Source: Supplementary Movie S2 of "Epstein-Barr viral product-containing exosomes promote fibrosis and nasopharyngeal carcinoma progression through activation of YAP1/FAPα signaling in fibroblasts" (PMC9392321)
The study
The authors isolate primary human fibroblasts from nasopharyngeal biopsies, treat them with exosomes purified from the culture medium of nasopharyngeal carcinoma cells with or without Epstein-Barr virus (EBV), and test how the fibroblasts respond.

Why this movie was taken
It is one of three matching live-cell movies; the others show fibroblasts given vehicle (PBS) or exosomes from EBV-positive HK1EBV cells. Here the exosomes come from EBV-negative HK1 cells; the related still-image experiment used 10 µg/ml. The fibroblasts carry LifeAct-RFP (red), which labels the actin cytoskeleton, overlaid on phase contrast (grey). Single panel. The methods give one image every 2 min, at 37 °C and 5% CO2; no clock is printed, and total duration and the time of exosome addition relative to the first frame are not stated. Many file frames are repeats. Scale bar 50 µm.

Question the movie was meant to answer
What do the shape, spreading, movement and actin of fibroblasts look like over time with exosomes from EBV-negative cells?

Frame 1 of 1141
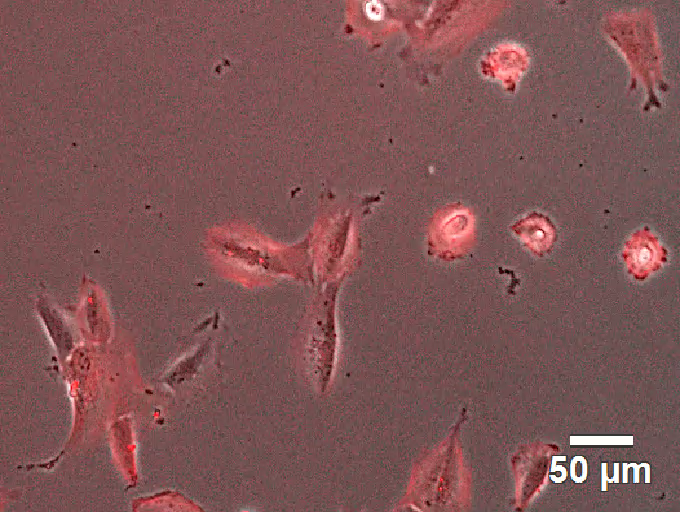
These primary nasopharyngeal fibroblasts crawl by coordinating three actin-based activities: branched actin polymerisation pushes a lamellipodium forward, integrin adhesions grip the substrate, and myosin II pulls on actin bundles to bring the rear along. LifeAct-RFP reports where filamentous actin lies, although its unbound pool also fills the cytoplasm. The experiment asks whether exosomes from EBV-negative HK1 cells alter this machinery. In other systems, tumour exosomes can push fibroblasts toward an activated, more contractile or motile state; whether these do so needs comparison with the PBS and HK1EBV movies.

The population is sparse and mixed. Several fibroblasts are spread and polarised, with broad bodies narrowing to tails, and some touch in small groups. Others are compact discs roughly 40 µm across with phase-bright centres, so they are thicker in the middle and ringed by a thin margin; they are probably still spreading after plating, but partial retraction would look the same in one frame. LifeAct is mostly diffuse, with few distinct stress fibres resolved and scattered bright spots, possibly reporter aggregates or vesicles. Dark particles cling to cell margins and tails and lie on bare substrate; they are far too large to be single exosomes, and their identity is unknown. Movement cannot yet be judged.

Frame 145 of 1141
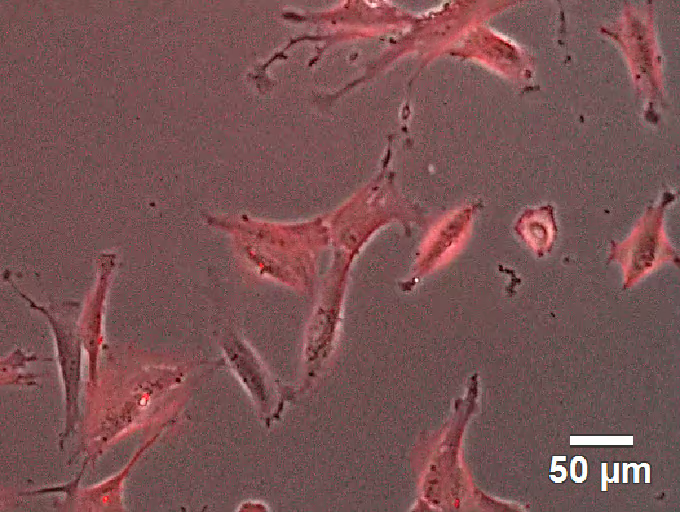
The fibroblasts are breaking symmetry and exploring: three of the four compact discs have turned into elongated or several-pointed cells, and a fixed debris clump shows that these movements are real. The left disc becomes a spindle, the right one grows corners and then a longer arm, and the upper one stretches and joins the neighbouring group. Their bright centres flatten, which favours spreading over the retraction I left open. The smallest disc only reshapes its margin. Polarising probably requires Rac-driven protrusion at some edges and RhoA–myosin contraction elsewhere.

The weakly labelled cell beside the left cluster is already polarised but turns, fanning out a thin lamella, swinging its long axis, stretching, then withdrawing its trailing end. The upper group sends long, branched processes onto bare substrate, and particles collect at many tips. LifeAct shows no clear gain in stress fibres.

Repeated frames prevent reliable speeds, and without the PBS movie this motility cannot be credited to HK1 exosomes.

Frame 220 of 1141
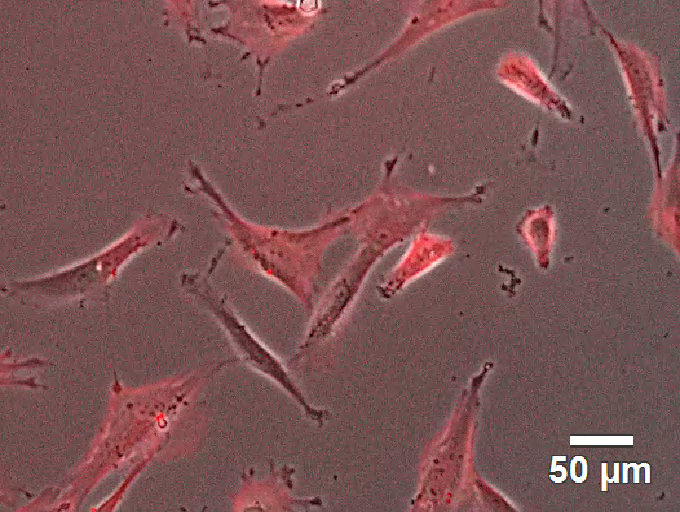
The fibroblasts now show fuller migration cycles, with tail release and separation as well as protrusion. The upper disc-derived cell leaves the group it had joined, rounds into a brighter club, then re-elongates with a narrow tail, so that contact was transient. Contact inhibition of locomotion could drive such partings, but chance detachment would look the same. The spindle formed from the left disc becomes a wedge with one broad end, probably because myosin shortens it while actin assembly widens that edge. Brighter LifeAct in both compact cells may reflect thickness rather than more F-actin. The cell formed from the right disc meanwhile migrates to the field edge and meets an elongated neighbour.

The central cluster stays connected while it swaps processes: it withdraws its upward tether and extends a long arm past the wedge. At the left, a spindle frees its tail from the large flat cell and aligns end to end with its weakly labelled neighbour, while the other weakly labelled cell stretches into a long spindle. The smallest disc finally becomes a teardrop, suggesting delayed polarisation rather than an inability to polarise.

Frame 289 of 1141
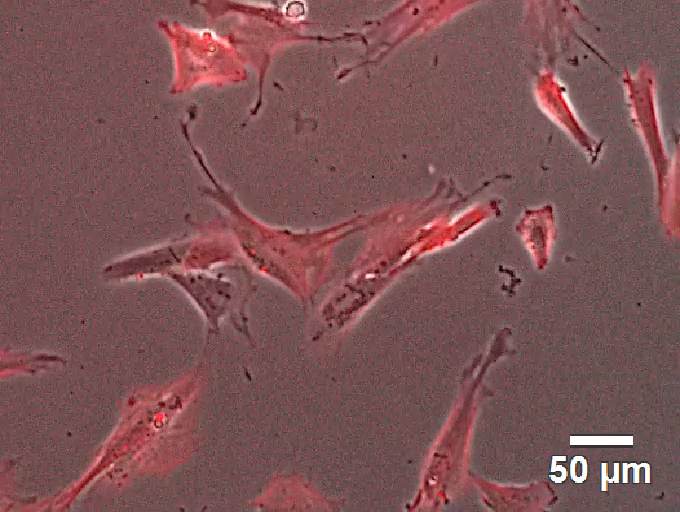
The wedge-shaped fibroblast divides, so this population is proliferating as well as migrating. It withdraws its processes and rounds into a phase-bright sphere, then becomes two-lobed and pinches into two daughters. Mitotic rounding normally combines adhesion loss, RhoA–myosin cortical tension and osmotic pressure; an actomyosin ring probably then cleaves the cell, though neither ring nor chromosomes is resolved. The daughters bulge irregularly, perhaps by blebbing, and respread into slender cells nearly end to end along their neighbour, which may guide them. Final abscission cannot be judged. The shortening I called migratory may partly have been premitotic retraction, and LifeAct brightening during rounding fits thickness.

At the left, the spindle advances into contact with the central cluster and shortens its rear, while the weakly labelled spindle pulls in its far end and fans out beneath it. A brighter polygonal cell enters beside the upper group. The teardrop stays put. One division says nothing about an exosome effect.

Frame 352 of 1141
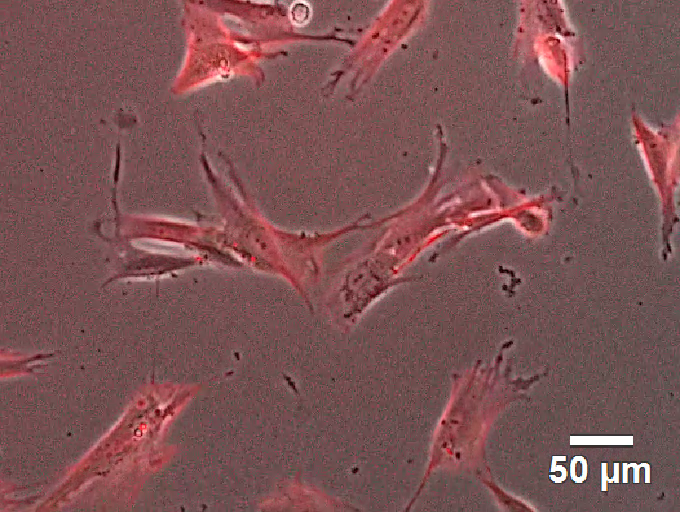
Contact now does what the teardrop fibroblast had not done alone: it moves. The nearest daughter of the recent division extends a bright, LifeAct-rich arm that touches the teardrop's broad end. The teardrop narrows while its pointed end stays anchored, then lets go and bunches up against the arm. The tail probably detached under tension, either pulled through the new contact or generated by its own myosin. The frames cannot separate these, or show a junction.

Elsewhere, fibroblasts reverse or repolarise. The club-shaped cell draws its body back toward the upper group, trailing a long thin tail that releases slowly. At the left, the spindle first bunches up, then re-extends away from the cluster, while its weakly labelled neighbour withdraws a long lower process and aligns beside it. Below, a fibroblast with one narrow front broadens it into several branches, suggesting competing protrusion sites. LifeAct brightens again in compacted bodies, consistent with thickness.

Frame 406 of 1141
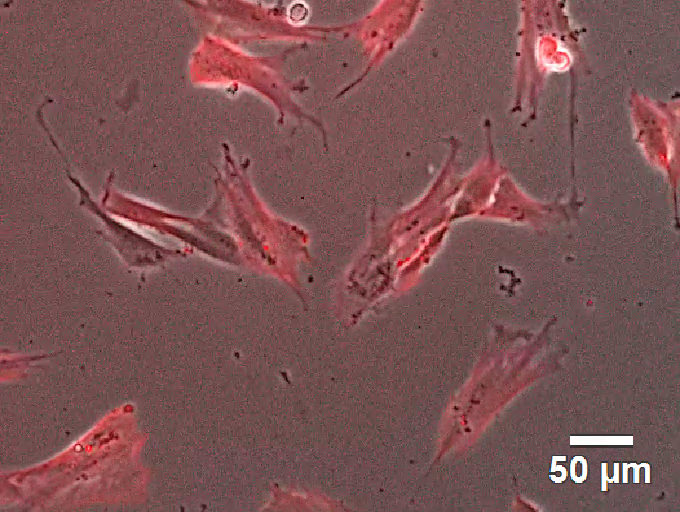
A second fibroblast divides: the club-shaped cell finishes rounding into a phase-bright sphere, holds that shape, then splits into two rounded daughters that have not respread. The retreat I called a reversal was therefore probably, at least in part, premitotic retraction.

Its tail thins to a broken strand on the substrate, probably retraction fibre, and a continuous thin process later reappears along the same line while the daughters are still round. It may belong to the spread neighbour beside them, perhaps following leftover membrane or matrix.

The former teardrop flattens into a triangular cell and reaches this strand with a fine-branched tip, while the LifeAct-rich arm beside it shortens and thickens. Its earlier bunching was thus transient, giving way to renewed protrusion.

The central cluster splits as its bridging arm withdraws. Below, the branched fibroblast loses its rear-side connection and narrows into a wedge, consistent with one front winning. The weakly labelled cell at the left sends out a new long process.

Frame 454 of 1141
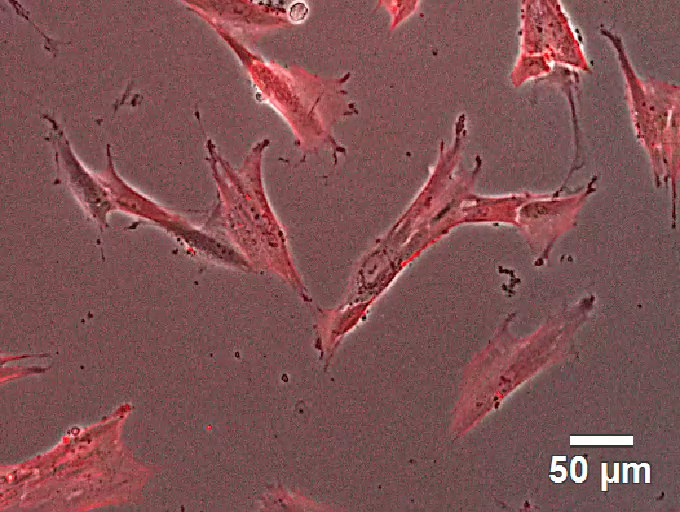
The fibroblasts complete several migration steps, and contact repeatedly seems to guide them. The two daughters of the second division flatten beside their spread neighbour into sharp-cornered cells, so post-mitotic adhesion is returning; their crisp, LifeAct-rich margins partly reflect sharper focus late in the interval. The thin process beneath them first fades and shortens, then regrows along the same line until it reaches the triangular cell, which favours a living cell extension over a mere remnant.

At the left, the weakly labelled cell barely shifts at first, then quickly draws its body along the long process it had sent out, pulling away from its neighbour. Its tip stays nearly in place, so the process probably served as an anchored front, and myosin pulled the body forward once the rear let go. The upper-left cell instead fans its narrow front into a broad lamella and trails a tail, probably through Rac–Arp2/3-driven actin assembly.

In the right half of the split cluster, the LifeAct-rich cell slides along its neighbour's flank and bunches beyond its end, trailing a bright strand. There it meets the tip of the left half, so the separation was brief. Below, the wedge advances and frees its tail, supporting one winning front.

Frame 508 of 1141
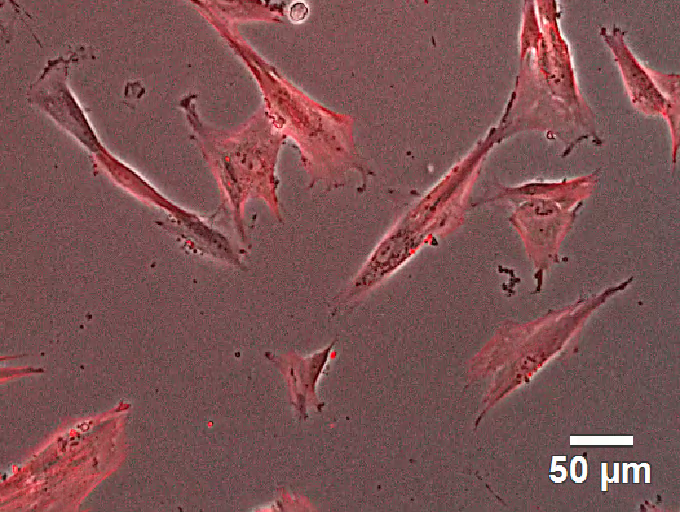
The fibroblasts rewire their contacts, breaking some bridges and turning toward other neighbours. The broad cell in the left half of the cluster reverses polarity: it sends a lamella up to the fan-shaped neighbour and touches it, while its opposite tip, which had just met the LifeAct-rich cell, pulls back. Rac-driven assembly at the new front and myosin contraction at the old tip could account for this.

The LifeAct-rich cell crawls away, stretching a thin tether from its neighbour until it parts, then recoils into a small, compact cell. That fits tension exceeding adhesion, though active release is possible.

Beside the second-division daughters, the thin process retracts as a weakly labelled lamella fans out in its place, strengthening the case that it was a living extension. This lamella meets the long spindle's tip. The arm beside the former teardrop lets go of the spindle, then sends a fine process back toward it. The lower wedge lengthens at both ends, so its single front is less settled than I suggested.

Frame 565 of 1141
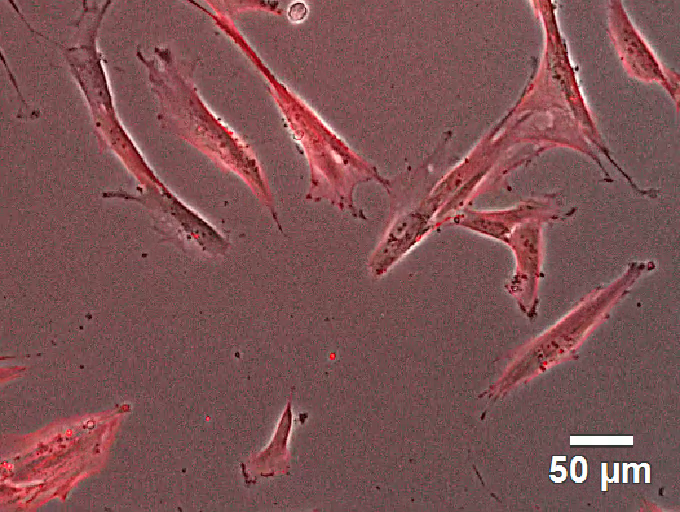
The fibroblasts now turn several contacts into directional moves. The broad cell at the left lets go of the spindle first, then of the fan-shaped neighbour, and becomes a spindle with a wide, ragged end facing away and a tapering rear. That fits contact inhibition of locomotion, although simple tail release is possible. The neighbour narrows behind its front, brightening in LifeAct, probably from thickness, and its front reaches a new lamella from the long central spindle.

The small, recoiled cell repolarises: it rounds, spreads a lamella, then crawls about its own length away with a tapered tail. Its recoil was therefore a pause.

The daughter beside the former teardrop quickly moves onto the long spindle's flank, and later sends a process back over the teardrop, which narrows. The teardrop's tip gathers a particle chain off the substrate, direct evidence that fibroblasts collect this material. The weakly labelled lamella above shows an oval, probably a nucleus, and extends a long process from its corner. The lower wedge narrows into a spindle, its broad lamella lost.

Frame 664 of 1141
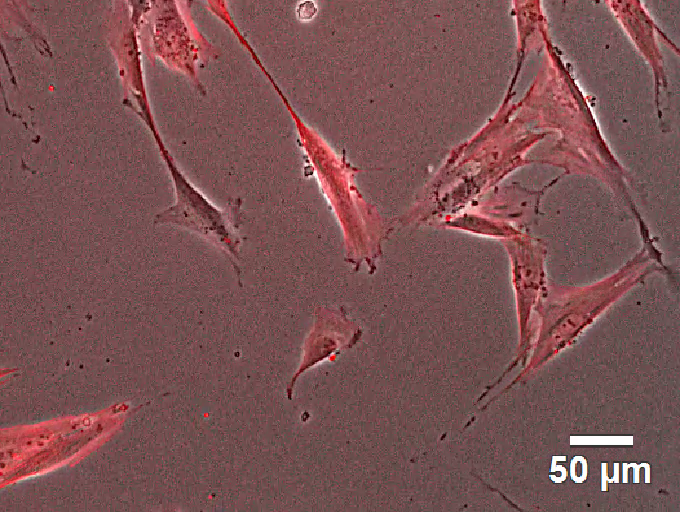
The fibroblasts show how readily they reverse polarity. The small cell that had crawled away turns its tapered rear into a new front: it slowly extends a thin process back toward the group, while its far end narrows, brightens in LifeAct at the tip, then abruptly lets go. The body recoils and turns phase-bright, and only then does the new front fan into a lamella as the cell re-spreads with a tail trailing the opposite way. Slow protrusion followed by abrupt release fits Rac-driven assembly at the new front and myosin pulling against old adhesions.

The former teardrop reaches the lower spindle, then lies along its flank instead of recoiling, so contact does not always repel these cells. The spindle broadens and stretches fine strands beyond its narrow end, leaving fragments that are probably retraction fibres. Its other end meets the weakly labelled lamella's long process, closing a ring of contacts.

The ragged-ended cell frees its tapered rear, which turns blunt and LifeAct-bright, and keeps travelling away as it nears the weakly labelled left cell; a thin point then regrows on its rear side. The left cell thins its neck and sprouts several lateral points. The fan-shaped cell narrows, advancing a new front beyond its former side contact.

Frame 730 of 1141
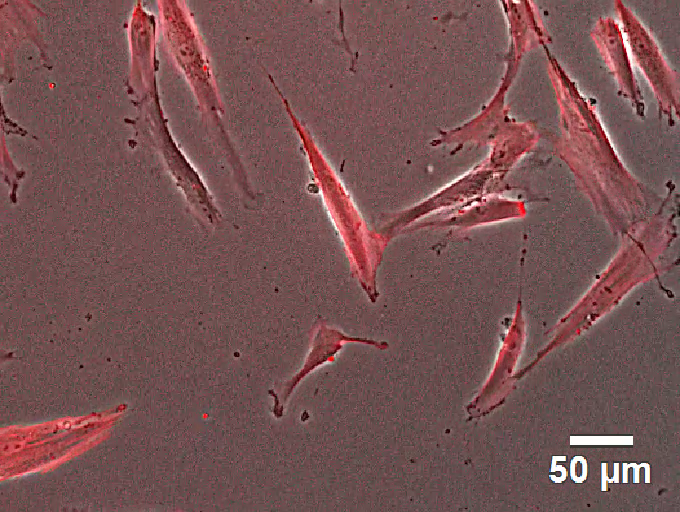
Contact now gives way to separation as the former teardrop fibroblast pulls out of the ring. Its shared bridge with the division daughter above thins gradually to a thread, then parts, and the cell shortens into a compact spindle and peels off its lower neighbour. The thread is left as a beaded line, probably a breaking retraction fibre. Soon after, LifeAct becomes intense in a narrow band along the daughter's blunt, newly freed end. This could be actomyosin condensing at a retracting edge, although folded membrane or a reporter aggregate could also brighten it.

The weakly labelled lamella draws in its side contacts and shifts along its long process, becoming a broad spindle. The lower spindle withdraws its tail and widens its opposite end, so these two cells now overlap, which again argues against simple contact repulsion.

The ragged-ended cell reverses: a pale, forked process grows back from its former rear beside the weakly labelled left cell, so its front did not hold. The fan-shaped cell's long tail shortens as its front sharpens, consistent with rear release. The small reversing cell narrows its lamella to a side arm while its opposite end extends, so its polarity remains unsettled.

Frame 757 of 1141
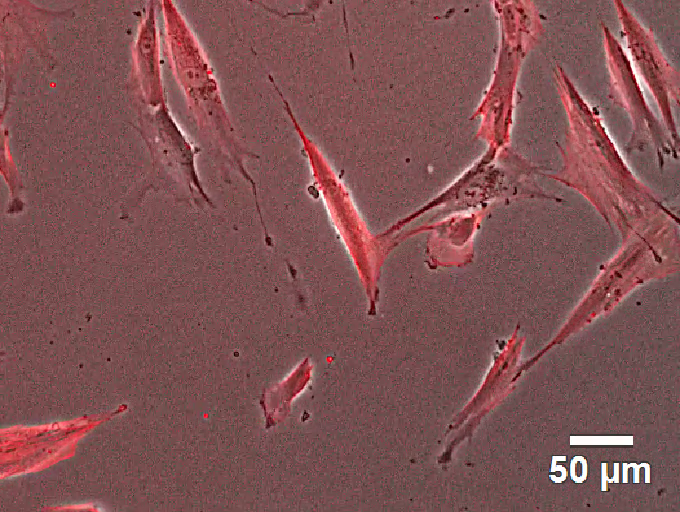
The fibroblasts are retracting edges and rebuilding fronts elsewhere, and LifeAct marks the edges pulling in. The division daughter's intense end band disperses as that end shortens, while a lamella spreads from its opposite flank and rounds out. The cell coming down from the upper group repeats the pattern: its overlapping margin brightens, turns concave and collapses, its side branches withdraw, and it narrows to a small contact on the long spindle. This favours transient actomyosin condensation over a stable reporter aggregate, though folded membrane remains possible. Local RhoA–myosin contraction with Rac-driven protrusion elsewhere could explain both.

The ragged-ended broad cell at the left overextends its returning process: the shaft thins to a beaded thread and the pale tip pinches off, leaving a small piece of cell on the substrate. Tip adhesion probably held while tension thinned the shaft behind it.

The long spindle extends pointed processes toward the broad spindle, which answers with its own. The former teardrop's thread shortens toward its body as its far end lengthens, so it is probably being drawn in as a tail.

The small reversing cell abruptly loses its side arm and compacts away. A bright spot on it stays behind, so that spot was not cellular actin.

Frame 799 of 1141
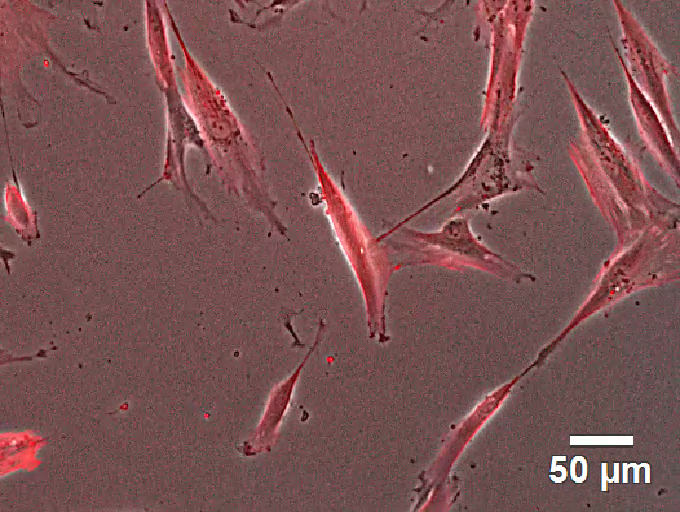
The fibroblasts resolve old attachments through slow protrusion and sudden rear release. At the left, two cells abruptly lose their tails late in the interval: the bright lower one recoils, leaving a LifeAct-positive speck at its old tip, and the one at the edge compacts beneath a thin thread. Myosin tension overcoming old integrin adhesions would explain the jumps.

The particle-rich, weakly labelled long spindle reaches the broad spindle on its right, then both margins withdraw. The broad spindle's retreating edge brightens, with streaks suggesting aligned actin bundles. This is a clearer candidate for contact inhibition of locomotion, although other local contacts persist.

Below the particle-rich cell, the division daughter, now the bright central spindle's small neighbour, narrows its rounded lamella into one pointed process, so one protrusion site wins. The lower-right spindle advances away along its axis while its link to the neighbour stretches thin. The small reversing cell lengthens at both ends.

Nearby, the tip shed by the broad cell sends out pale fans and forks and shifts while fixed spots stay put. It is probably a motile fragment without a nucleus; in other cells, pieces cut from the nucleus can still bleb [PMC4552846]. The small reversing cell's new process closes in on it.

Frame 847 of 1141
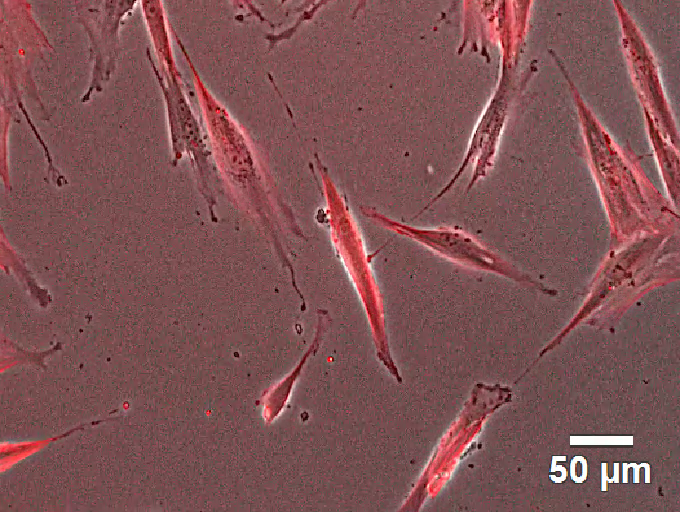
The fibroblasts turn old attachments into tails and retraction fibres while fresh fronts use their neighbours as tracks. At the lower right, the spindle's link thins to a thread as a second, brighter cell enters from beyond its leading end, so the two meet head-on. The newcomer lies along the spindle with a blunt, LifeAct-rich end at its back, while a weakly labelled, particle-edged lamella climbs the spindle's flank, passes its tip and fans out. That lamella is probably the newcomer's front, although overlap hides which cell owns it. Passing without recoil would argue against simple contact inhibition here.

The bright central spindle merges two toes into one point and moves that way, leaving a broken fibre behind, consistent with one front winning. Its small neighbour narrows into a spindle and slides off its flank. The small reversing cell stretches slowly, then abruptly frees its lower end, which brightens as the body compacts toward its widened tip.

At the left, the recoiled bright cell regrows a thin process to its old speck, perhaps along a fibre. The broad cell's shed tip condenses into a stationary ring, so its movement was short-lived, as the broad cell's new process grows back toward it.

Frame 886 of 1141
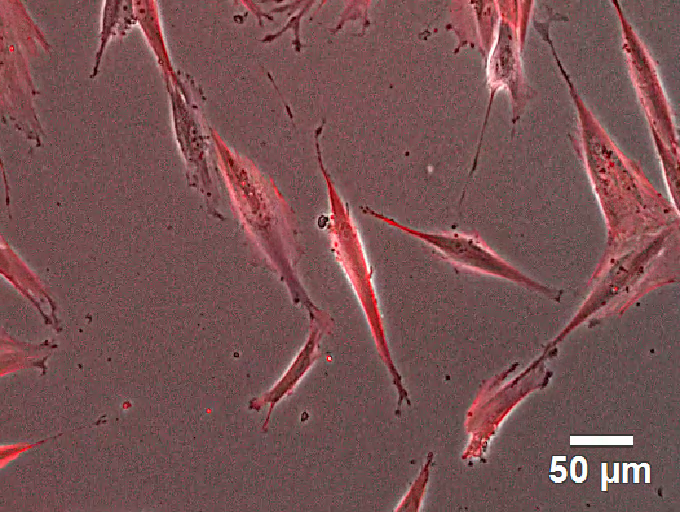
The fibroblasts pair new contact with release of the opposite end. The broad cell abruptly frees its upper tail, and its leading process broadens and meets the small reversing cell's lamella. The dark ring, its own shed tip, vanishes as that front arrives, so it was probably picked up or covered. The small cell had slowly regrown its lower end into a long spindle; that end then snaps back, leaving forked points, while the contact holds. Myosin pulling on ageing adhesions would explain this repeated slow-stretch, fast-release cycle.

At the lower right, the passing cell parts from the spindle, which moves off the opposite way, so these are two cells that slid past each other. The passing cell's front meets the right-hand cell's process while its trailing edge stays blunt and LifeAct-rich.

The central spindle lengthens at both ends, branching below, so its single front has not fully won. Above it, the particle-rich cell draws back toward the upper group and compacts, its forked process collapsing to a thread.

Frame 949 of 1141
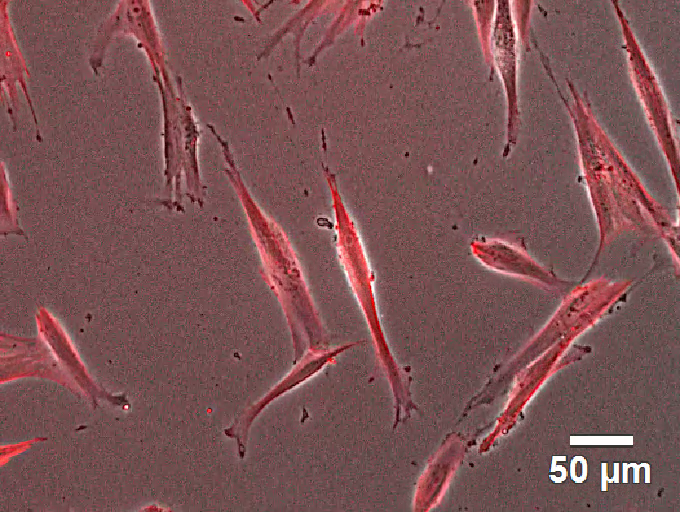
The fibroblasts again advance along neighbours before freeing their rears, and head-on meeting does not stop them. At the lower right, the right-hand cell's process goes beyond the passing cell's front and spreads along its flank, while that cell narrows into a bright spindle with a side branch. The right-hand cell draws in its outer margin, then separates from the large cell above; its blunt, newly freed end is rich in LifeAct and trails thin fibres, consistent with actomyosin contraction at a releasing rear.

The small neighbour follows the same sequence: its tip broadens onto this cell, its opposite tail thins, then pulls in over several steps with a LifeAct-bright end, while the contact persists. At the left edge, another cell loses its tail quickly, then advances slowly.

The broad cell separates from its weakly labelled neighbour and shortens, then regrows a long process upward, so that release did not fix its polarity. The particle-rich cell's old thread breaks up, but its other point lengthens downward: the withdrawal I described was only partial.

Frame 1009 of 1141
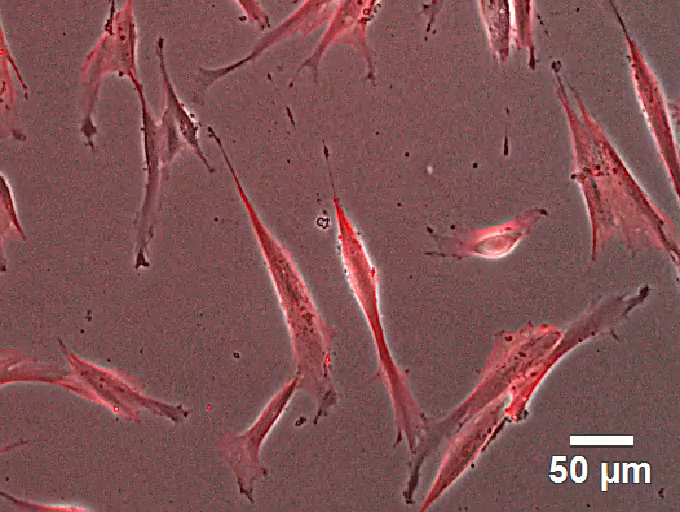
The fibroblasts resolve several contacts by repolarising, and the small neighbour does so most completely. It first widens toward the lower-right pair, then sends a particle-tipped process the opposite way, frees its old end late and pulls away. That rear brightens in LifeAct before the body becomes compact and phase-bright, then stretches into a two-ended spindle. The contact I called persistent was therefore temporary; myosin-driven rear contraction with Rac-driven assembly opposite could explain the switch.

In the pair, a thin, particle-lined process grows beyond the upper end, roughly along the earlier fibre, then broadens into a weakly labelled lamella. Overlap obscures which cell owns it, but the passing cell's bright rear moves the same way as the lower spindle advances alongside. The right-hand cell's opposite process fans out to meet the central spindle.

The particle-rich cell's downward point thins, breaks and leaves a fragment, so that extension was not a lasting front. The small reversing cell withdraws its upper tip and spreads its lower end, while the broad cell advances downward, drawing its upper process into a tail.

